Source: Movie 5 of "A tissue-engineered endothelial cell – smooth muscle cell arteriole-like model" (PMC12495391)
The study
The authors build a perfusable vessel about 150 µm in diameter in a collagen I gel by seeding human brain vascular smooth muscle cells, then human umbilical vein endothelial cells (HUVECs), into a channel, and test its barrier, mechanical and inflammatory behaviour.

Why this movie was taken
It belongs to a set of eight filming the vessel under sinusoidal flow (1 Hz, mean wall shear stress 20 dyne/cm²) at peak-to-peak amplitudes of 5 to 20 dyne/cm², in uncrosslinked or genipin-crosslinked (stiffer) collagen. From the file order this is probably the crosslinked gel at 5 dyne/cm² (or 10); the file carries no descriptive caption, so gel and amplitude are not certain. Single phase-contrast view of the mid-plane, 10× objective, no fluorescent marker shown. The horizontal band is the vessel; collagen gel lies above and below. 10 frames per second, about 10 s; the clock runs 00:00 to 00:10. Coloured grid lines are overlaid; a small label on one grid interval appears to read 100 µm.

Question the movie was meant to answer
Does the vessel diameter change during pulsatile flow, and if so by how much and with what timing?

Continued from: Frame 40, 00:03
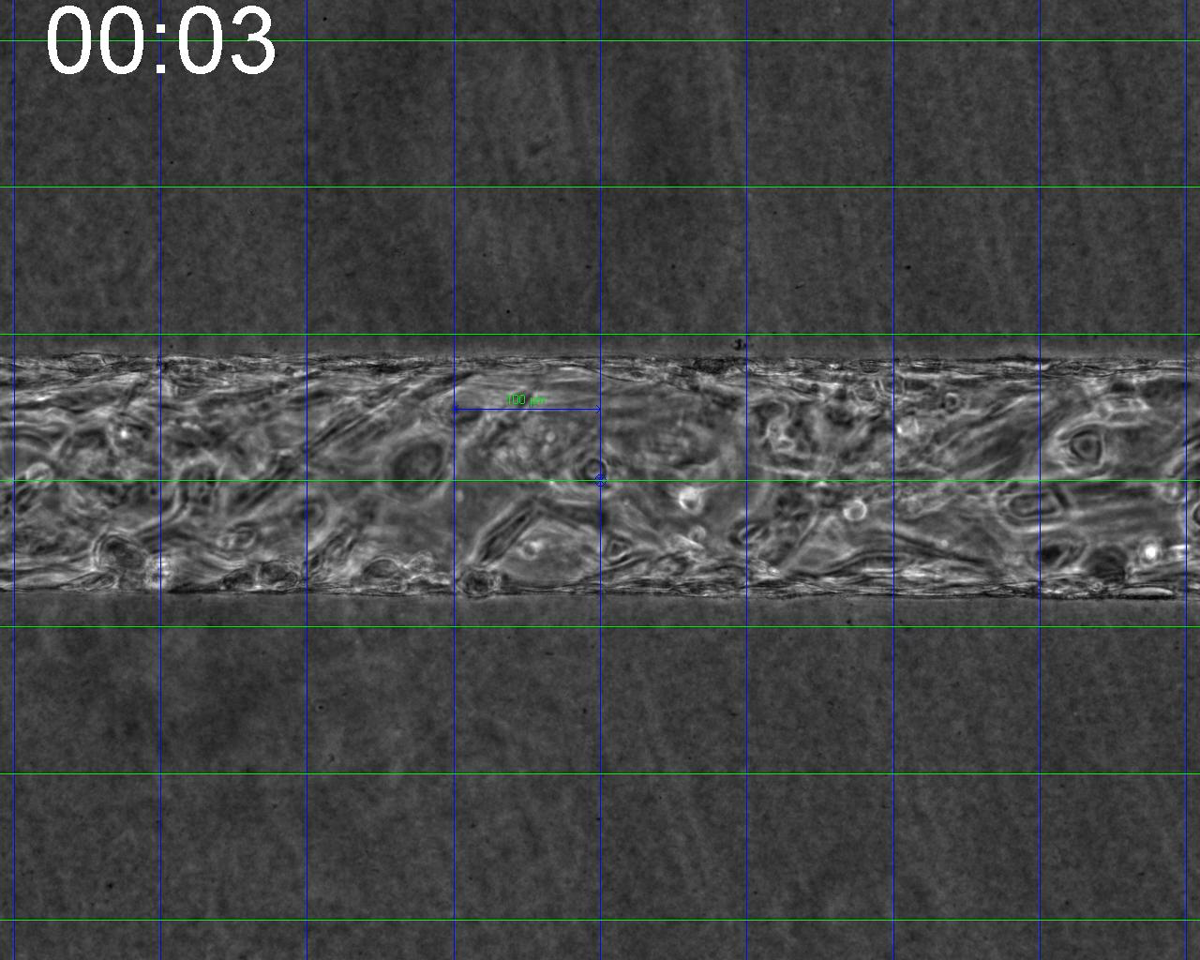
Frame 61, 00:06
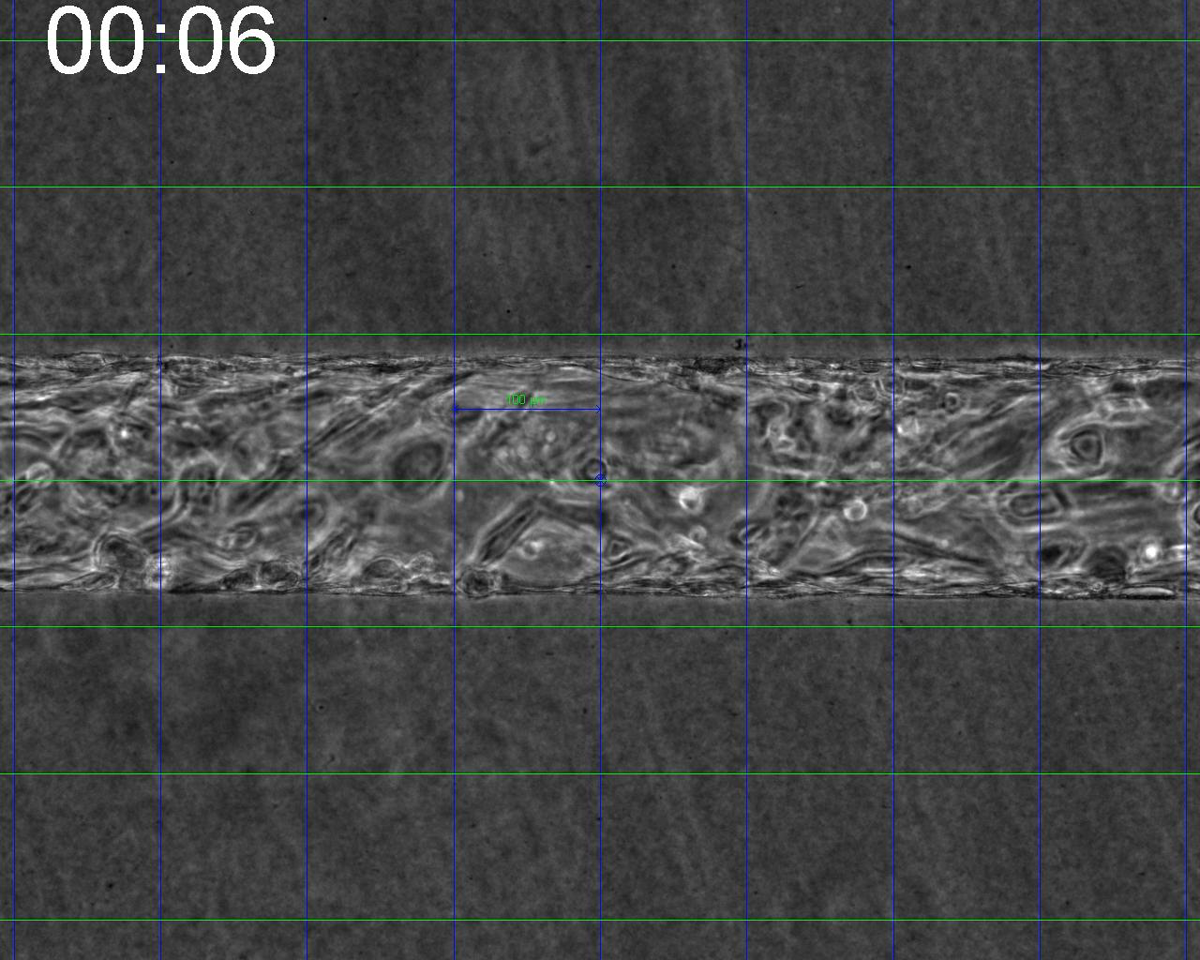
The vessel pulses through two more cycles at 1 Hz, each swinging the diameter by about 0.7-0.9 µm. The collagen moves with it and returns each time, so the cyclic load is not ratcheting the gel outward. The small lengthwise shift of the construct reverses, again without a lasting change in diameter.

From about 5 s, one rounded cell among the face-on cells begins to change: a darker crescent forms along one side of it and grows clearer with each beat, while the spread cells around it keep the same pattern. It could be turning on a loose attachment, moving its contents, or altering shape slightly; phase contrast cannot tell these apart.

With about six seconds on record, the smooth muscle question becomes a little more informative. In mouse cerebral arterioles, spontaneous vasomotion centres near 0.1 Hz [PMC10942987], so a strong rhythm would probably have begun to show. The cycle-averaged diameter has stayed within about 0.1 µm, but steady tone, muscle too weak to move the gel, or little contractile activity would all look the same here. Any endothelial response to the shear, such as calcium or nitric oxide signalling, would be invisible without a marker.

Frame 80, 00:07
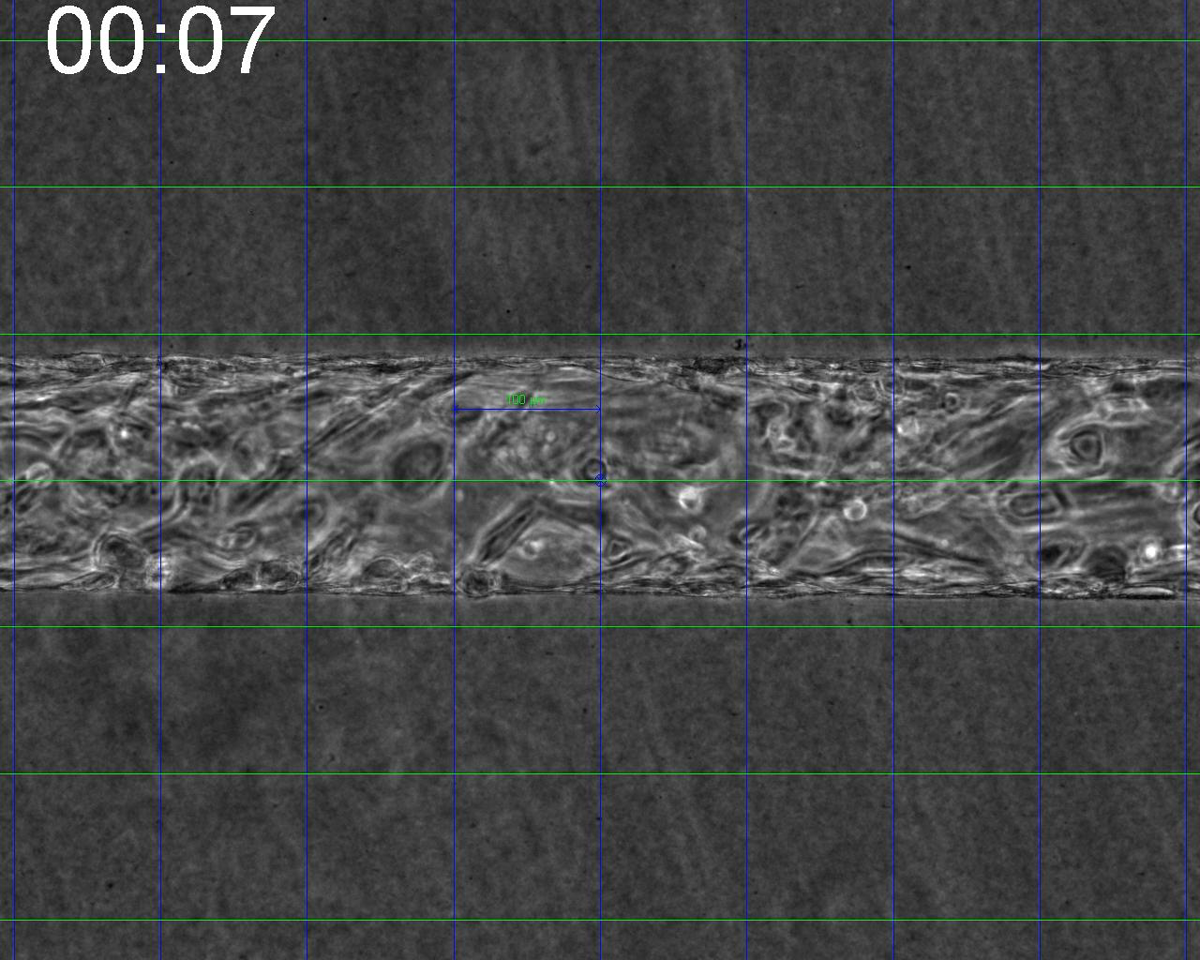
The vessel pulses through two more 1 Hz cycles with the same small swing, about 0.7-0.9 µm, and is widening again at the end. Its average diameter dips by about 0.1 µm and recovers, so neither creep in the collagen nor a sustained contraction appears.

The rounded cell that had begun to change keeps its new crescent through every beat, so the change is lasting and not a passing flicker. A bright rounded cell elsewhere slips slowly along the axis relative to its neighbours, by roughly 0.3 µm so far, probably because it is held less firmly than the spread cells.

The oblique and elongated cells keep their orientation. That is expected: HUVECs under shear have been seen to align after about six hours, with new actin stress fibres [PMC5272905]. Their present arrangement therefore probably reflects seeding, wall curvature and earlier culture, rather than a response to these few seconds of flow.

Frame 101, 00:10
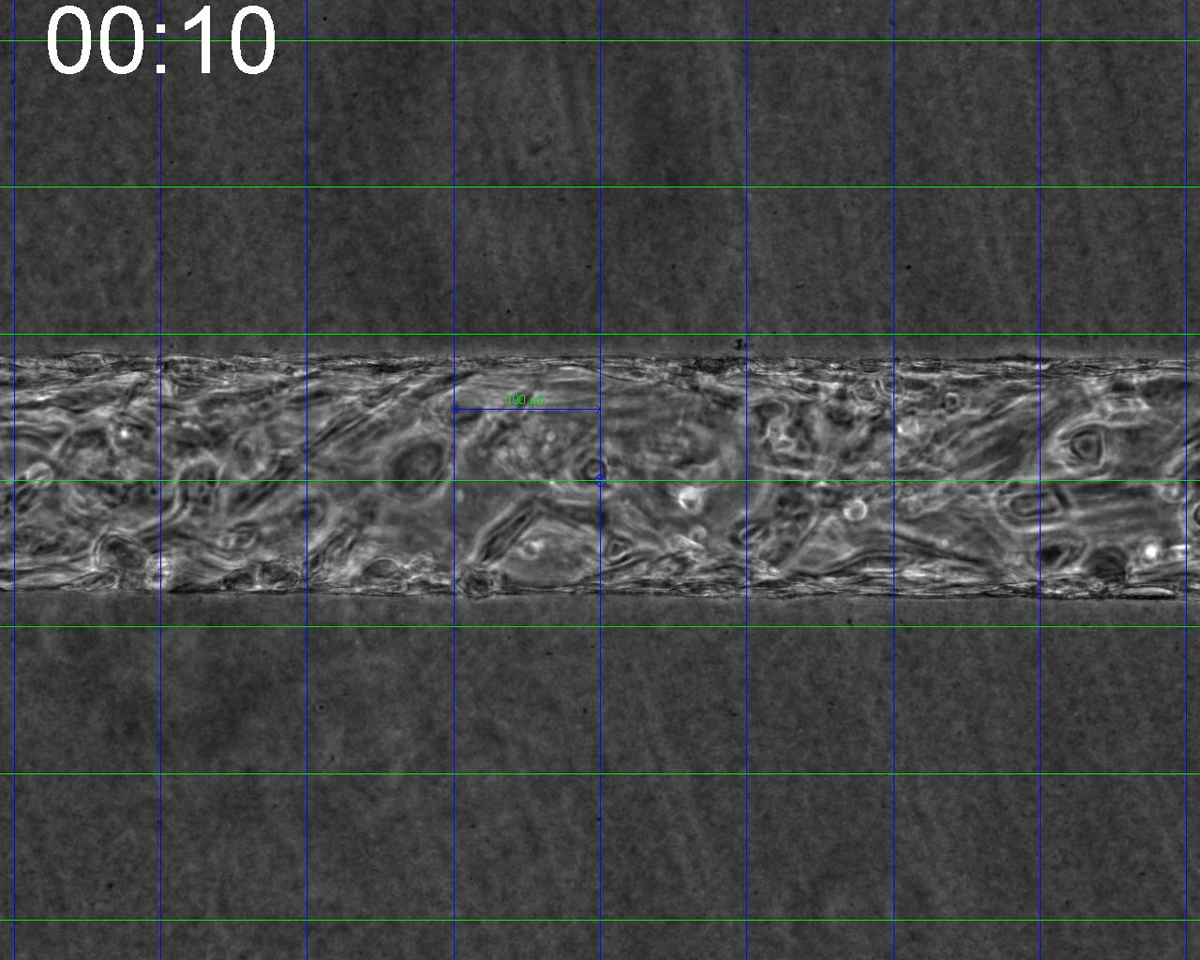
The vessel ends the recording as it began, pulsing through two more 1 Hz cycles and finishing at nearly its starting diameter. The swing stays at about 0.7-0.8 µm, close to 0.5% of the diameter, so ten cycles have neither softened nor stiffened the wall measurably. The swing is not uniform: it falls from about 0.9 µm at one end of the imaged segment to 0.65 µm at the other, which could mean pressure dropping downstream or a local difference in gel or cell support.

Some rounded and granular cells have changed slightly in internal pattern by the end, while the spread cells have not. One bright rounded cell has moved about 0.4 µm relative to its neighbours, yet none has detached.

The smooth muscle shows no clear slow rhythm over about one ten-second vasomotion cycle, with the average diameter steady to about 0.1 µm. A thin muscle layer, perhaps 5 µm thick and generating about 1 kPa, would squeeze inward with about 60 Pa, similar to my assumed pressure swing. Switching on such a contraction should therefore have narrowed the vessel detectably, so none of that size began here. Constant tone remains possible. The recording also cannot test flow-mediated dilation, which in living arterioles usually develops over tens of seconds or longer.

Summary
This vessel mimics an arteriole: endothelial cells should line the lumen, smooth muscle should lie outside them, and collagen gel stands in for tissue. Each pressure pulse loads wall and gel together, so passive elasticity should dominate any 1 Hz diameter change. Active smooth muscle tone and endothelium-driven dilation usually act more slowly.

From 00:00 to 00:10 the vessel distends and recoils once per second, for ten cycles. The motion is too small to catch by eye: the walls move apart and together by about 0.8 µm on a diameter of about 165 µm, and the collagen moves with them. Cells and gel also rock together along the axis by about 0.9 µm, roughly a quarter cycle out of step with the diameter. The averaged diameter stays within about 0.1 µm, so there is no creep or sustained contraction. Most cells only ride with the wall. A few rounded cells change slightly, but none detaches and no cell realigns.

The cells therefore feel about 0.5% cyclic circumferential strain with the varying shear. A stiff gel, a weak local pressure swing, or both could keep it this small. The record cannot isolate steady smooth muscle tone or test slow dilation, and unlabelled phase contrast cannot assign cells to the two types.

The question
Yes, the diameter changes, by 0.78 ± 0.07 µm peak to peak per cycle (about 0.5%), at 1.0 Hz. It is widest near 0.2 s after the start of the record and every second after, and narrowest about half a second later, so rise and fall take similar times. The lag behind flow or pressure cannot be given, because neither is visible. In three companion recordings the same vessel swings by about 0.65, 1.1 and 1.3 µm. This recording is therefore the second smallest of the four, probably the 10 dyne/cm² condition if the swing follows amplitude. In the two recordings checked of another, wider vessel (about 230 µm, with cells sprouting into the gel, presumably uncrosslinked), the swing is about 14 and 30 µm, or 6-13%. That supports a stiff gel as the main reason the present pulse is small, though the vessels also differ in size and the gel labels are not certain.

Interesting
1. Many cells lie obliquely to the vessel axis. They could be smooth muscle wrapping helically, or endothelium not yet aligned with flow. The orientation is clear, its meaning is not. Staining for VE-cadherin and smooth muscle actin, with confocal depth, before and after a day of flow would decide.

2. Lumpy cells cluster along one edge, and a few rounded cells change while spread cells do not. From about 5 s one rounded cell gains a dark crescent that persists, and a bright rounded cell slips about 0.4 µm along the axis. They could be dividing cells, dying cells still anchored, or cells turning on loose attachments. I am confident of the first change, less so of the slip, and not of cell state. Viability dye, phospho-histone H3 and stepped shear would test this.

3. The diameter swing falls from about 0.9 to 0.65 µm along the imaged 0.7 mm, and all four recordings of this vessel show the same trend. Pressure loss toward the outlet could cause it, or uneven gel or cell support. The gradient is clear, its cause is not. Reversing the flow, or filming several positions along the channel with a pressure record, would tell.

4. The vessel and gel rock lengthwise once per second. Shear drag looks too weak to do this in a stiff gel, and the gel far from the vessel moves almost as much as the wall. An axial push from the pressure pulse or tubing is more likely. Tracking a mark on the chip wall would separate motion of the gel from motion of the whole device.

